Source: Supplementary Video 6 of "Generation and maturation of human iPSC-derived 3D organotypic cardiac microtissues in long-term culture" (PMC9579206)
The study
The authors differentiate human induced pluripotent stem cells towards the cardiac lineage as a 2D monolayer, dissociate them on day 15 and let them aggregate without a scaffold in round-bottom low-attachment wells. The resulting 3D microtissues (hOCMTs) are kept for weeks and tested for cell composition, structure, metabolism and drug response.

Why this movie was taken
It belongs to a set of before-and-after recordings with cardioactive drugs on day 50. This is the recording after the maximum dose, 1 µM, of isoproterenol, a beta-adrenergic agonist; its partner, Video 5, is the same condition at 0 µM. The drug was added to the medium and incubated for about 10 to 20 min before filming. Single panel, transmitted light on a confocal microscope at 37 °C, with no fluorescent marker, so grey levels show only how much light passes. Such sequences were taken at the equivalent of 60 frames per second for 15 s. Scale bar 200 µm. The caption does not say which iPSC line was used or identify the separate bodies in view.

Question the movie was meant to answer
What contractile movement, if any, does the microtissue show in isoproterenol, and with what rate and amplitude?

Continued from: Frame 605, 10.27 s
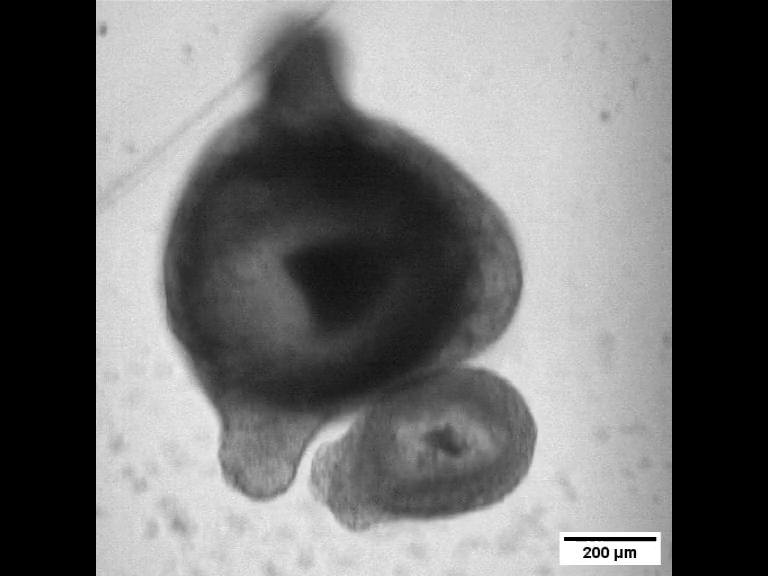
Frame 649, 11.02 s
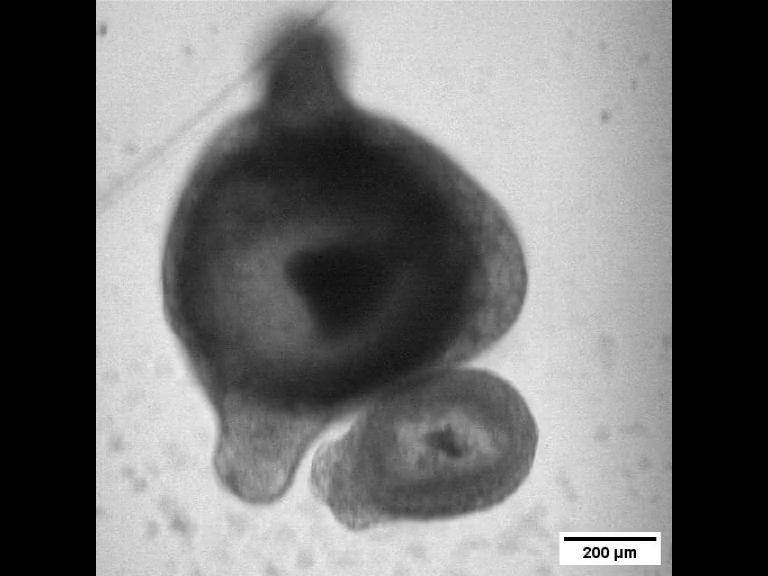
The microtissue relaxes from its ninth beat and then waits in diastole, with no tenth beat visible by 11.02 s. The flank lobe recovers most of its roughly 10 µm excursion by 10.39 s. The lobe beside the smaller body regains its length just as fast, but its outer side is still about 9 µm inward then and refills only by about 10.53–10.65 s. The dense core and shoulder slide back over the same period. Only the lobe's width lags, and it does so along with the main mass, so mechanical drag or softer tissue fits better than slow calcium removal in the whole lobe.

This beat ended two short cycles in a row, yet the margins return to their resting outlines. Calcium clearance and recoil thus appear to keep up at this pace, without visible residual tension or after-contractions.

The ninth beat began near 10.22 s, so the current interval exceeds 0.80 s, too early to tell a short cycle from a pause. The smaller body moves back only about 3 µm, in step.

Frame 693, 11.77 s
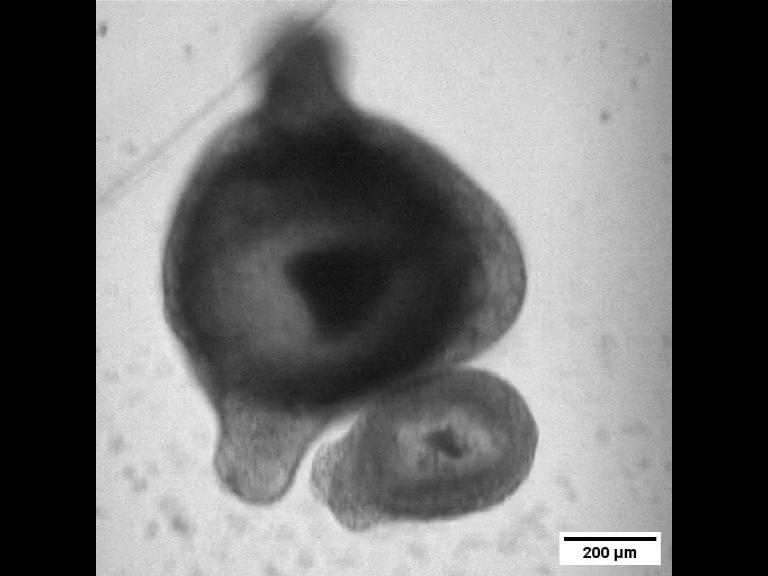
The microtissue fires its tenth beat at ordinary size and is almost relaxed again by 11.77 s. The outlines stay at rest to 11.28 s. By 11.39 s the lobe beside the smaller body is drawn up by about 6 µm, with the flank lobe and core following within a few hundredths of a second. The flank peaks near 11.43 s, about 9 µm inward, and is already recovering at 11.51 s, when the dense core is still 11 µm toward the neck. The flank is nearly back by 11.65 s; the opposite margin and the core settle by 11.77 s, but about 4 µm of shoulder displacement remains.

The interval is about 1.16 s, a third short cycle in a row. This further favours a pacemaker near 1.1 s with occasional pauses over paired beats, perhaps with slightly fluctuating diastolic depolarisation. Nine intervals average about 1.21 s, or 50 beats per minute. The smaller body shows no clear beat of its own.

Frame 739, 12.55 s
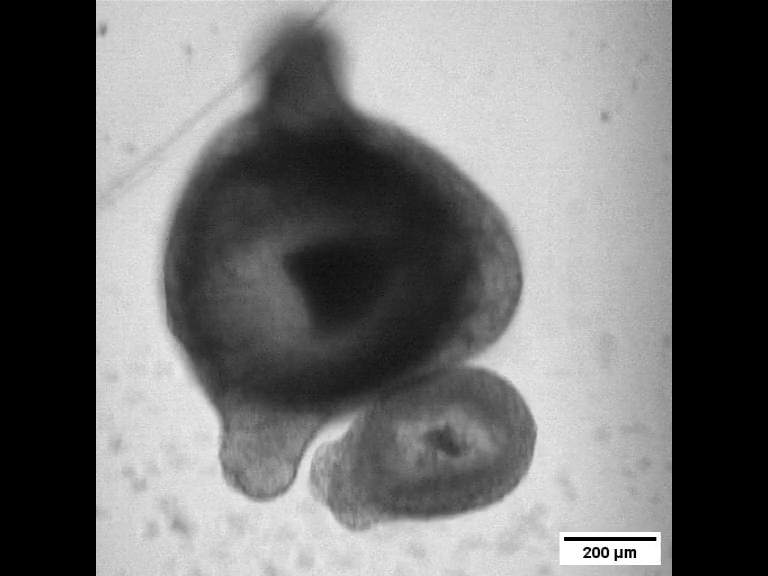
The microtissue rests in diastole, then fires its eleventh beat at full size. The outlines and dense core hold still from about 11.9 to 12.41 s, apart from the last few micrometres of shoulder recoil. By 12.55 s the flank lobe has pulled in by roughly 10 µm, and the lobe beside the smaller body has narrowed by about 14 µm and drawn up by about 9 µm. The opposite margin has moved only about 1 µm, as expected from its later peak in earlier beats. The dense core shifts about 11 µm toward the neck, so the same broad muscle is recruited again.

This interval is about 1.11 s, a fourth short cycle in a row. The excursions match those of the ninth and tenth beats, so there is no sign of alternating strong and weak beats, and calcium release is probably similar each time.

Ten intervals average about 1.20 s, or 50 beats per minute, fitting a 1.1 s pacemaker with occasional pauses. The smaller body moves only about 3 µm, in step.

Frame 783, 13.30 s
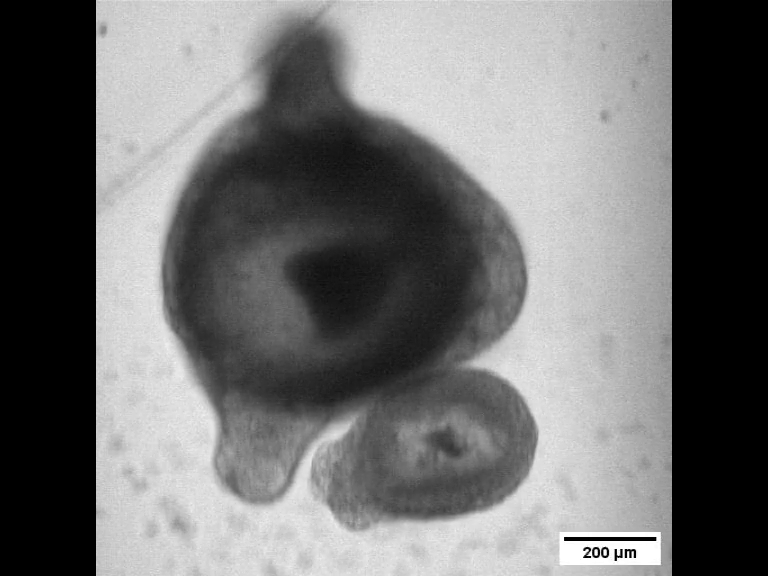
The microtissue relaxes from its eleventh beat and then stays in diastole, with no twelfth beat visible by 13.30 s. The flank lobe recovers most of its roughly 10 µm excursion by 12.67 s. The lobe beside the smaller body is still narrow then, and regains about 13 µm of width and some length mostly by 12.81–12.93 s. This is the same regional lag as before, and the dense core and neck base slide back over the same period.

From about 12.93 s the outlines hold still, even after four short cycles in a row, so calcium removal and recoil probably keep pace without residual tension. Visible movement fills only about 0.3–0.5 s of a 1.1 s cycle. The muscle could therefore mechanically follow a faster pacemaker, which again points to slow impulse generation or propagation as the limit on rate.

The current interval exceeds 0.75 s, too early to tell a short cycle from a pause. The smaller body returns only a few micrometres.

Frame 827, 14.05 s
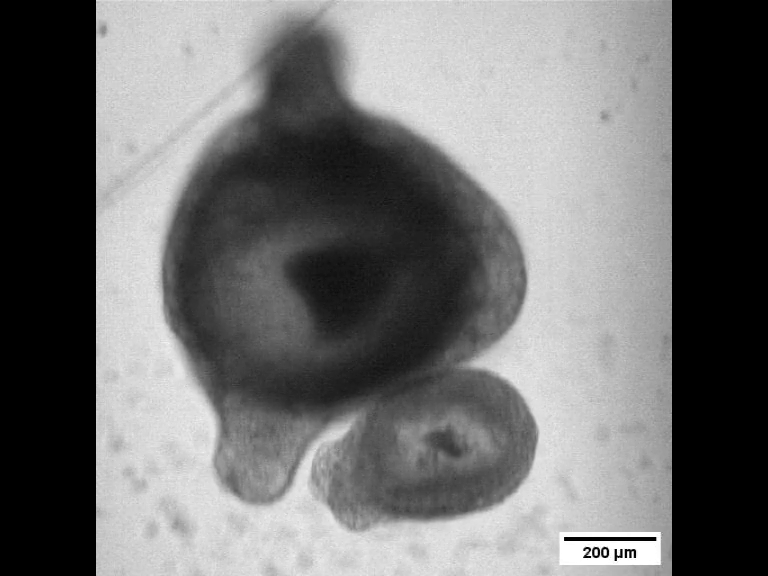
The microtissue fires its twelfth beat and is back in diastole by the end of the interval. The outlines stay at rest to 13.55 s. By 13.67 s the flank lobe has pulled in by roughly 8 µm and the outer side of the lobe beside the smaller body by about 12 µm, while the opposite margin has moved only about 2 µm. The flank is restored by 13.79 s, just when the opposite margin reaches its 5 µm peak; that margin and the lobe settle by about 13.93 s. The two sides therefore reach their inward limits about 0.14 s apart, through later shortening of that wall or the mass swinging back.

This interval is about 1.09 s, a fifth short cycle in a row. These five average about 1.10 s, or 54–55 beats per minute, matching the first three. The underlying pacemaker period therefore probably stayed stable, with the two pauses as interruptions rather than a progressive change in rate. Over all eleven intervals the tissue averages about 1.19 s, or 50–51 beats per minute, so there is no sustained acceleration within this recording. The smaller body barely moves.

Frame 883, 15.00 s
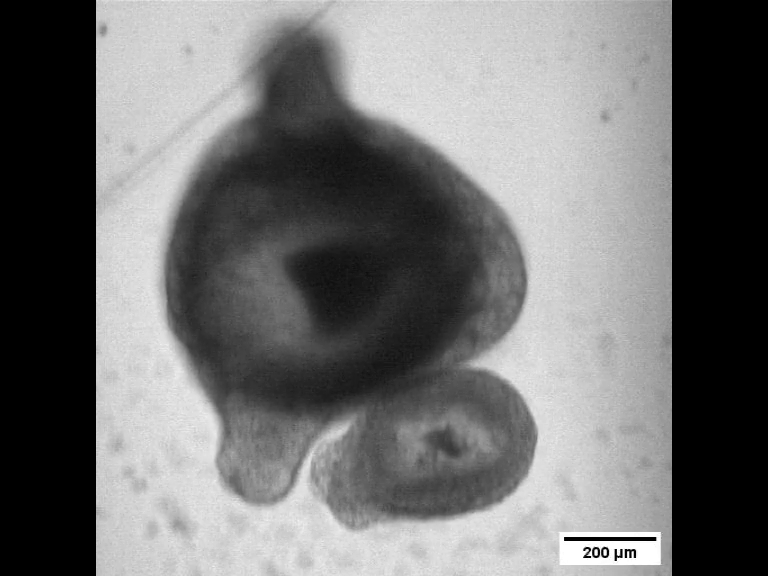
The microtissue fires its thirteenth beat and is partway through relaxing as the recording ends. Its outlines rest to 14.68 s. Just before 14.85 s the flank lobe peaks roughly 10 µm inward, and the lobe beside the smaller body has narrowed and drawn up. At 15.00 s the flank is restored, but the opposite margin remains about 4 µm, that lobe's outer side about 6 µm and the shoulder about 10 µm inward, so their later recovery persists to the last beat.

This interval is about 1.19 s, a sixth short cycle in a row; the six average about 1.12 s. Over all twelve intervals, the tissue averages about 1.19 s, or 50–51 beats per minute, with two pauses.

The muscle therefore beats as one coordinated, probably electrically coupled unit after isoproterenol, with flank excursions near 10 µm and no visible after-contractions. In the 0 µM partner recording, what appears to be the same tissue beats only about 26 times per minute, so its rate roughly doubled, which fits working beta-adrenergic receptors. Force and calcium handling stay unmeasured. The smaller body is carried a few micrometres with hardly any change of shape, so its own contractility remains unproven.

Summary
The microtissue is a scaffold-free mass of human cardiac cells that beats spontaneously. Its pacemaker, calcium release and conduction are invisible here; what shows is the muscle shortening. It fires 13 beats, starting at about 0.5, 1.6, 2.7, 3.8, 5.4, 6.5, 8.1, 9.1, 10.2, 11.4, 12.5, 13.6 and 14.8 s. In each, distant regions start moving within about 0.05 s of one another, so the cardiomyocytes are probably electrically coupled. Their peaks are staggered: the flank lobe peaks and springs back first, while the opposite margin peaks about 0.14 s after it, and the other lobe's width and the shoulder near the neck recover within roughly 0.3–0.5 s. The tissue then settles close to its original outline, with a slow last recoil of the shoulder and no after-contraction.

Most cycles last 1.0–1.2 s, but two, ending near 5.4 and 8.1 s, last about 1.6 s. All beats are of similar size. The smaller body moves only 3–4 µm, in step, almost without changing shape, so it is probably carried passively.

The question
The microtissue contracts rhythmically as a whole in 1 µM isoproterenol: 13 beats, averaging about 51 per minute, or about 54 without the two pauses. The flank margin moves in by about 9–10 µm, the lobe beside the smaller body narrows by about 13–15 µm on its outer side, and the core is drawn about 11 µm toward the neck, with overall width falling by only about 1.5%. Comparing 0.00 s (rest) with 3.91 s (contracted) shows the amplitude; the kymograph shows the rate.

Movement and rate are answered clearly. Amplitude is answered partly, because edge displacement is neither force nor muscle shortening. A drug effect on rate is supported: in the 0 µM partner, apparently the same tissue turned by about a quarter, the beat comes every 2.3 s, about 26 per minute, so the rate roughly doubles. The undrugged control pair changes much less, from about 27 to 31 per minute. This is one tissue. The changed orientation prevents a fair comparison of amplitude, and relaxation is not clearly faster. In other scaffold-free human cardiac microtissues, isoproterenol likewise raised the rate without changing amplitude, but shortened contraction and relaxation (PMC7290967).

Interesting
First, the two pauses are about 1.4–1.5 times the usual cycle, too short for one simple dropped beat. A competing pacemaker, variable exit conduction or fluctuating depolarisation could cause them. The 0 µM partner beats very regularly, yet the second undrugged control recording is also irregular, so the drug need not be the cause. The pauses are clear; their cause is a guess. Longer recordings with voltage dye, with and without drug, could locate the impulse source.

Second, regions peak and relax at different times. At 15.00 s the flank is restored while the opposite margin, the other lobe's side and the shoulder remain inward. I am fairly sure of the lag. That lobe's length recovers as early as the flank and only its width lags, so softer tissue or tugging by the main mass seems likelier than slow calcium removal throughout it. Calcium imaging with motion tracking, then stiffness measurement and SERCA and troponin staining, would help separate them.

Third, beats after the pauses are at most about 5% larger at the flank and core, close to ordinary beat-to-beat variation. In mature myocardium, longer rest often strengthens the next beat, so this could mean limited sarcoplasmic reticulum storage. Confidence is low: there are only two pauses. Controlled pacing with programmed pauses, force measurement and caffeine-released calcium would test it.

